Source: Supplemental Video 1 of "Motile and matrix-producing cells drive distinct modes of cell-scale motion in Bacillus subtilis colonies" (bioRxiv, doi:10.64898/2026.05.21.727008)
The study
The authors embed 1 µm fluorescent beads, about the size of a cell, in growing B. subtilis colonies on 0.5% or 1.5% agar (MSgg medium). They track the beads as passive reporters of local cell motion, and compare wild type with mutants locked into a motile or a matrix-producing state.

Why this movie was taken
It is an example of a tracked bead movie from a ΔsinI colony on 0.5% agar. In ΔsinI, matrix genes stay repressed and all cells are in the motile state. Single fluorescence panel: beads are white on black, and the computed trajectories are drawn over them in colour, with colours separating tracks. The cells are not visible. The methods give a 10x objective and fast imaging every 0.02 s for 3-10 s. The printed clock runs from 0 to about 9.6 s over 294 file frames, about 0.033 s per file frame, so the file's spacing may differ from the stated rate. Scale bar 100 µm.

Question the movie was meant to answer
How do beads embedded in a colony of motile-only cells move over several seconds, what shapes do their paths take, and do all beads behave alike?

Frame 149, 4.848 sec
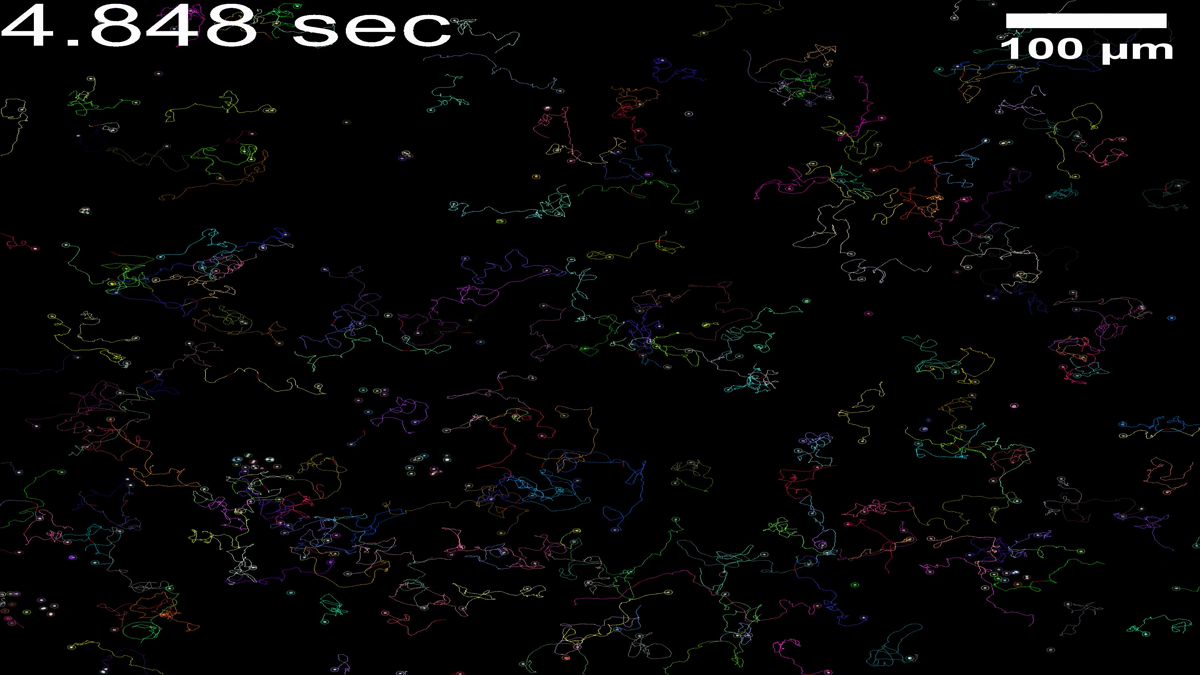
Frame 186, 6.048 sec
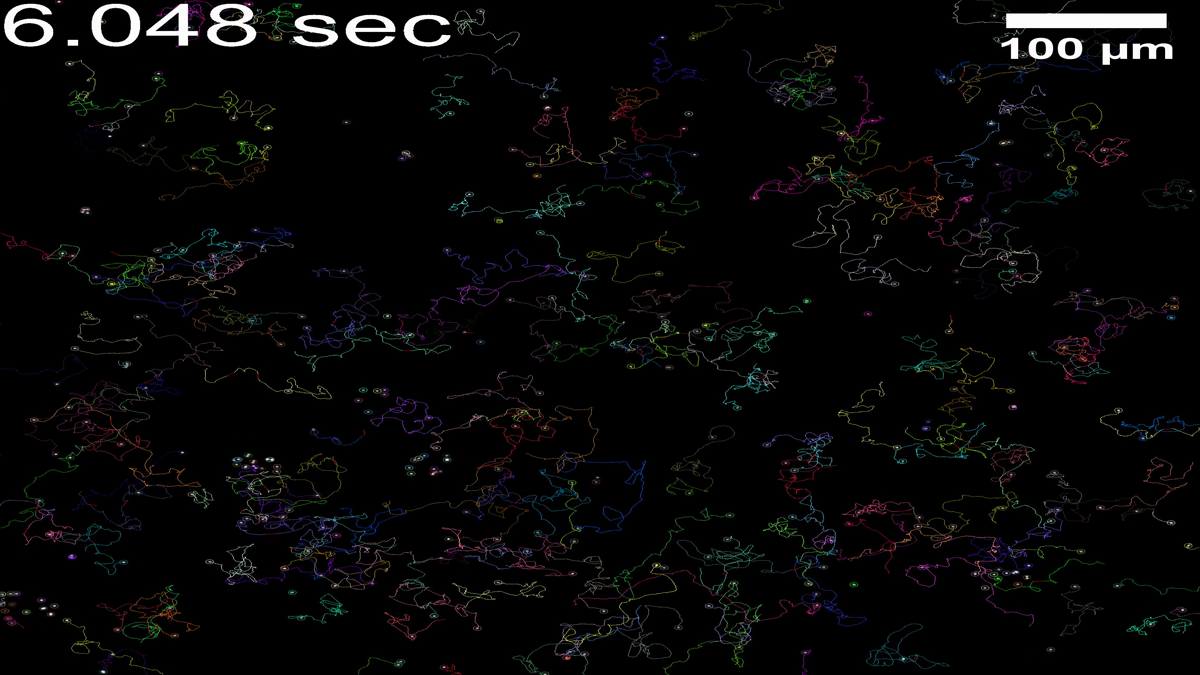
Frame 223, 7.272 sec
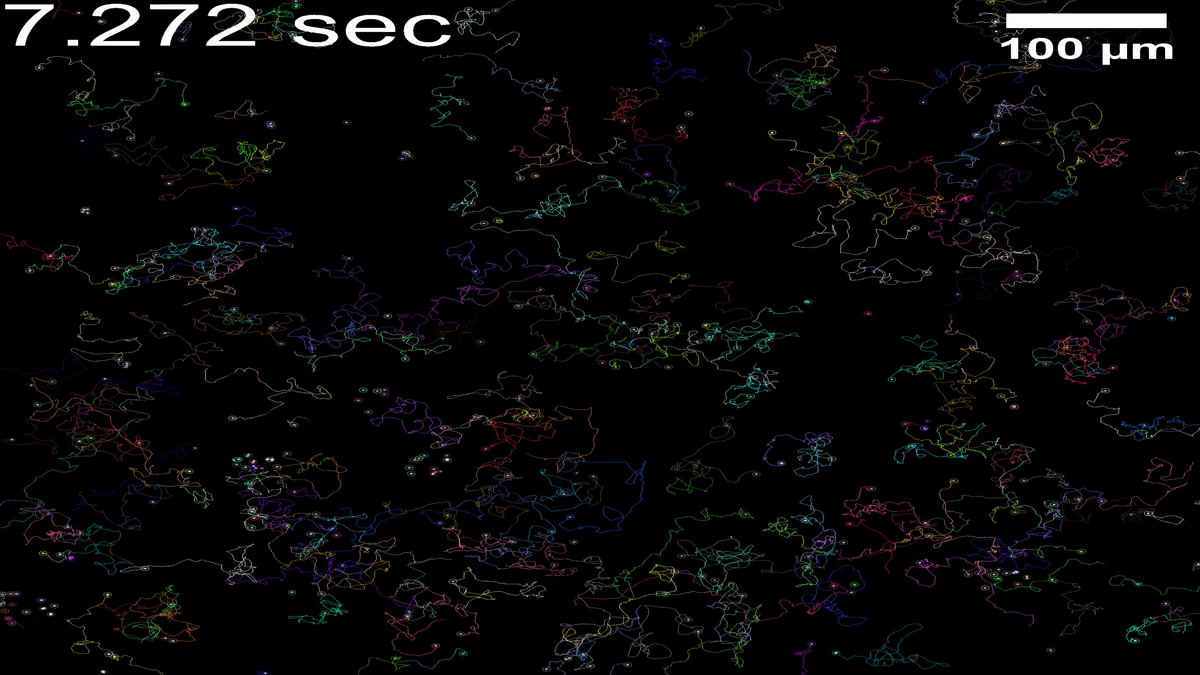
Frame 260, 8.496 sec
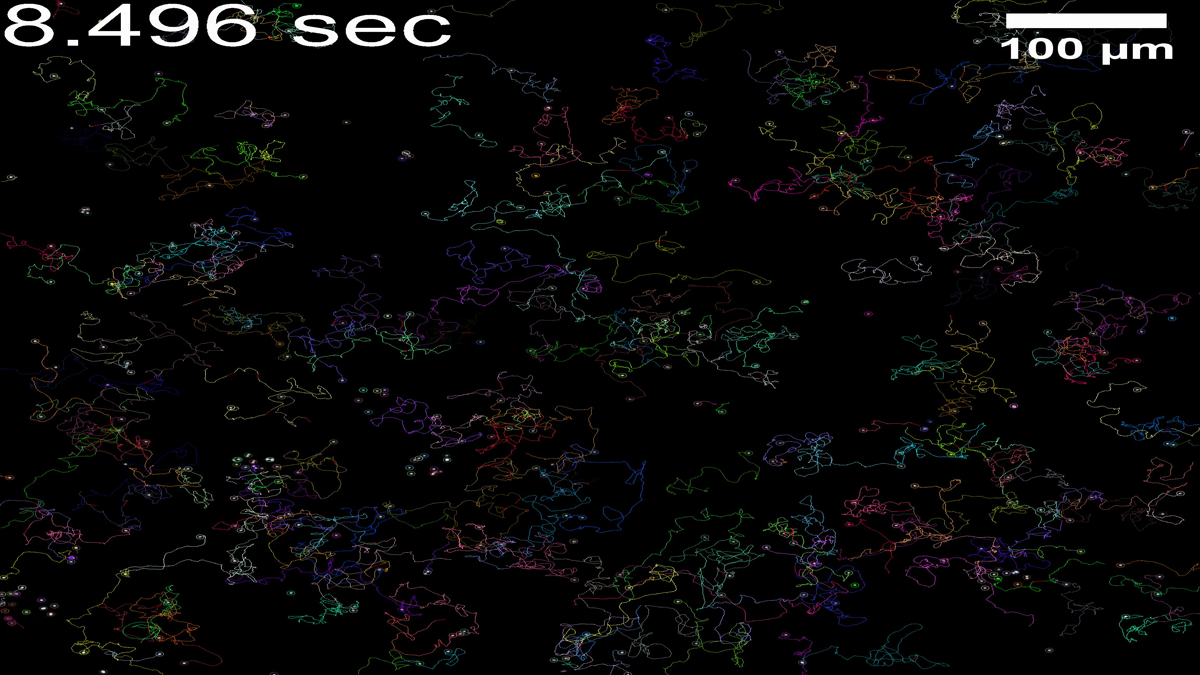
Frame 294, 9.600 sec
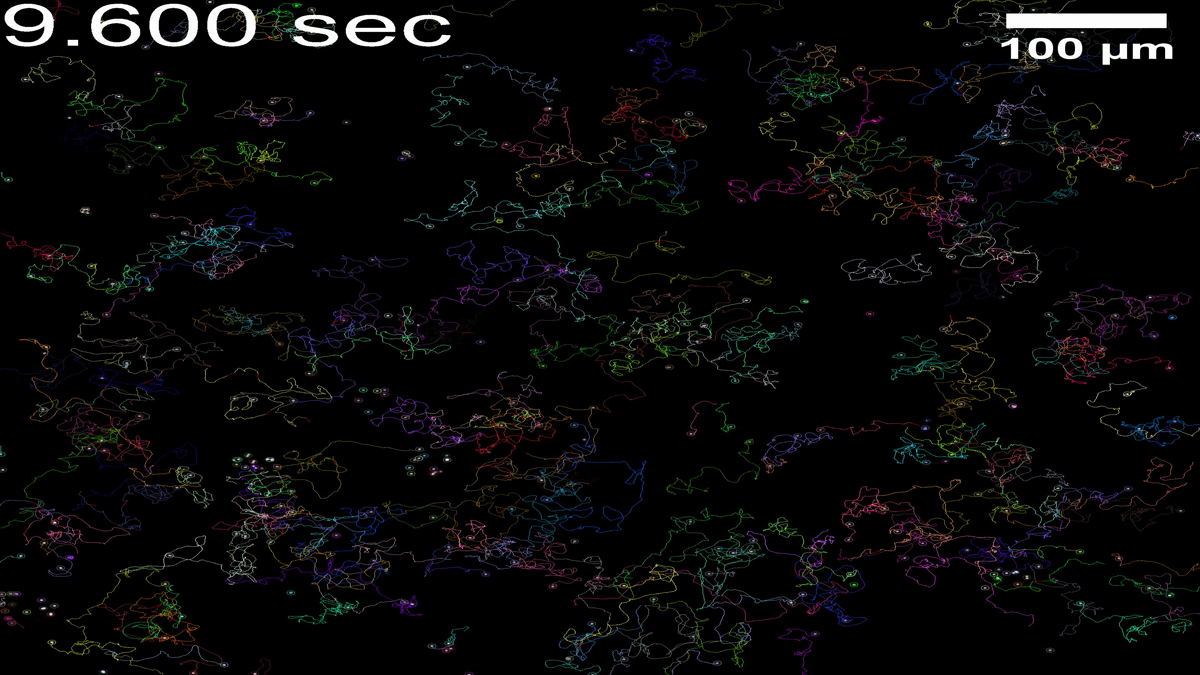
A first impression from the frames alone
Rare runs of about 50-55 µm lasting around a second, several times longer than the usual heading memory. Seen: a few beads cover 52-55 µm along nearly one heading in about 0.8-1.1 s, whereas most headings are lost within 0.1-0.2 s. The two faster runs average about 60 µm/s, about twice the single swarm-cell speed quoted in the notes, so one pushing cell is an unlikely cause. Inference: beads may occasionally ride a coherent jet of aligned swimmers, or hop between successive aligned swirls. If run lengths have a heavy tail, these few events could dominate long-range transport in motile-only colonies.

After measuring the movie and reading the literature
Long straight bead runs mostly fit chance
In one film of swimming-only Bacillus subtilis, 39 of 551 bead tracks move more than 50 micrometres in about a second, but random walks with the same measured speeds and directional memory give about as many, so special jets are not needed, although the three longest runs are slightly more than expected.

In a colony where every cell is motile, 1 um beads are stirred by the swimmers. The first reader noticed a few beads going nearly straight for about a second and proposed jets or a heavy tail.

What counts against a chance explanation comes first. Three of 7,005 straight runs exceed 70 um where Gaussian nulls expect 0.4-0.9 (P 0.025-0.05, post hoc). If all beads share one speed, the null gives 29+-5 tracks over 50 um against 39 (P 0.05). If memory is recomputed without the 39 event tracks, it gives only 19+-4, though removing the longest-moving tracks lowers that null by construction. The cells around a running bead cannot be seen, so cause is untested.

The runs are real. The picture is stretched 1.78-fold sideways and skips source frames; after correction, 39 of 551 mobile tracks move over 50 um within 1.1 s, throughout the movie. The lower-left bead covers 52 um in 0.84 s, and the bead reaching a fixed group covers 56 um in 1.10 s.

Most are expected. Velocity memory has an integral time of 0.15 s. With the measured memory, track lengths and bead-to-bead speed spread, Gaussian walks give 34-41 such tracks and 9.5-12 straight runs over 50 um, against 39 and 10. The persistent walk the first reader named gives 36 tracks and 17 runs, at least as many as seen, which meets the stated refutation criterion. Displacements over 50 um carry 1.4% of the 0.79 s mean-square displacement, so they do not dominate transport on that scale. The null test always detects 20 added jets but 10 only 60% of the time; a handful of jets cannot be excluded.

About 60 um/s is fast but ordinary for these beads (90th percentile 67; the paper's mean is 95.4, a check, above my 39 for reasons I cannot settle). So speed does not single out the runs. Neighbours of running beads move together no more than neighbours of other fast beads, in small samples of 9-28 beads.

Neither other movie is a fair replicate: Video 3 has 28 mobile tracks in a small field, Video 2 has four.

The paper already describes directed periods in this movie, without run lengths. The nearest opened paper reports the same ballistic-to-diffusive crossover for colloids in dense bacterial films. Only this movie's numbers are added.

Verdict, for this one movie: true observation, mechanism not needed and not tested.

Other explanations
(1) A few true jets or streams besides the background: 0.11. For: items a-c in the best explanation. Against: counts over 40 and 50 um fit heterogeneous nulls. Neighbours give no evidence for it: at 2-8 um mean cosine 0.28 (9 event beads, 95% -0.11 to 0.54) against 0.33 for fast beads not in runs; at 8-12 um -0.21 (17 beads, -0.53 to 0.07) against 0.04; at 12-20 um -0.15 (28 beads, -0.29 to -0.02) against -0.08. So no extra co-motion is seen, but narrow streams are untested and the samples are small.
(2) Heavy-tailed (Levy-like) walk dominating transport: 0.03. Against: near-exponential run lengths to 60 um and 1.4% MSD share. For: three runs beyond 70 um.
(3) Linking errors for most runs: 0.02. Against: small steps and the authors' single-colour tracks.
(4) Drift: 0.01. Mean drift -0.5, -0.5 um/s.
(5) Truncation bias: 0.01. Null tracks have the same durations; speed before loss is 32.3 against 33.7 um/s.
Hopping between successive swirls is compatible with the best explanation and untested.

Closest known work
Nearest: PMC11509676 (opened in passages): colloids in a quasi-2D S. marcescens film are ballistic below 0.2 s and diffusive above 0.5 s, with non-Gaussian jumps much reduced at high cell density. Same: short memory, near-Gaussian in dense suspension. Differs: species, air-water interface.
PMC4598630 (opened in passages): swarm cells do Levy walks; its introduction says embedded beads 0.5-10 um diffuse normally. Differs: cells tracked.
PMC6881698 (opened in passages): nanorods above B. subtilis swarms show power-law flights; swirls about 10 um and 0.2 s. Differs: my 1 um beads show near-exponential runs to 60 um.
PMC9145994 (opened in passages): tracers in bacterial turbulence show straighter paths and exponential displacement tails at high activity. Differs: non-Gaussian.
Not opened: PMC4613199, PMC11066042.
Left as new: only the numbers for this movie (memory time, run counts against a null); no new phenomenon.

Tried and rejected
Unconstrained clock reading failed, constrained reading worked. The horizontal scale bar was rejected for y. The first phase-contrast tracking crashed, rerun in a check. A search near the full-field right-hand group found no track. My earlier statement that neighbours move oppositely during runs is withdrawn as a general claim: with bead-level intervals only the 12-20 um bin excludes zero, and ordinary fast beads show a weak negative value there too. I saw Figs 3 and 5 and some text before the null test, which does not use them.

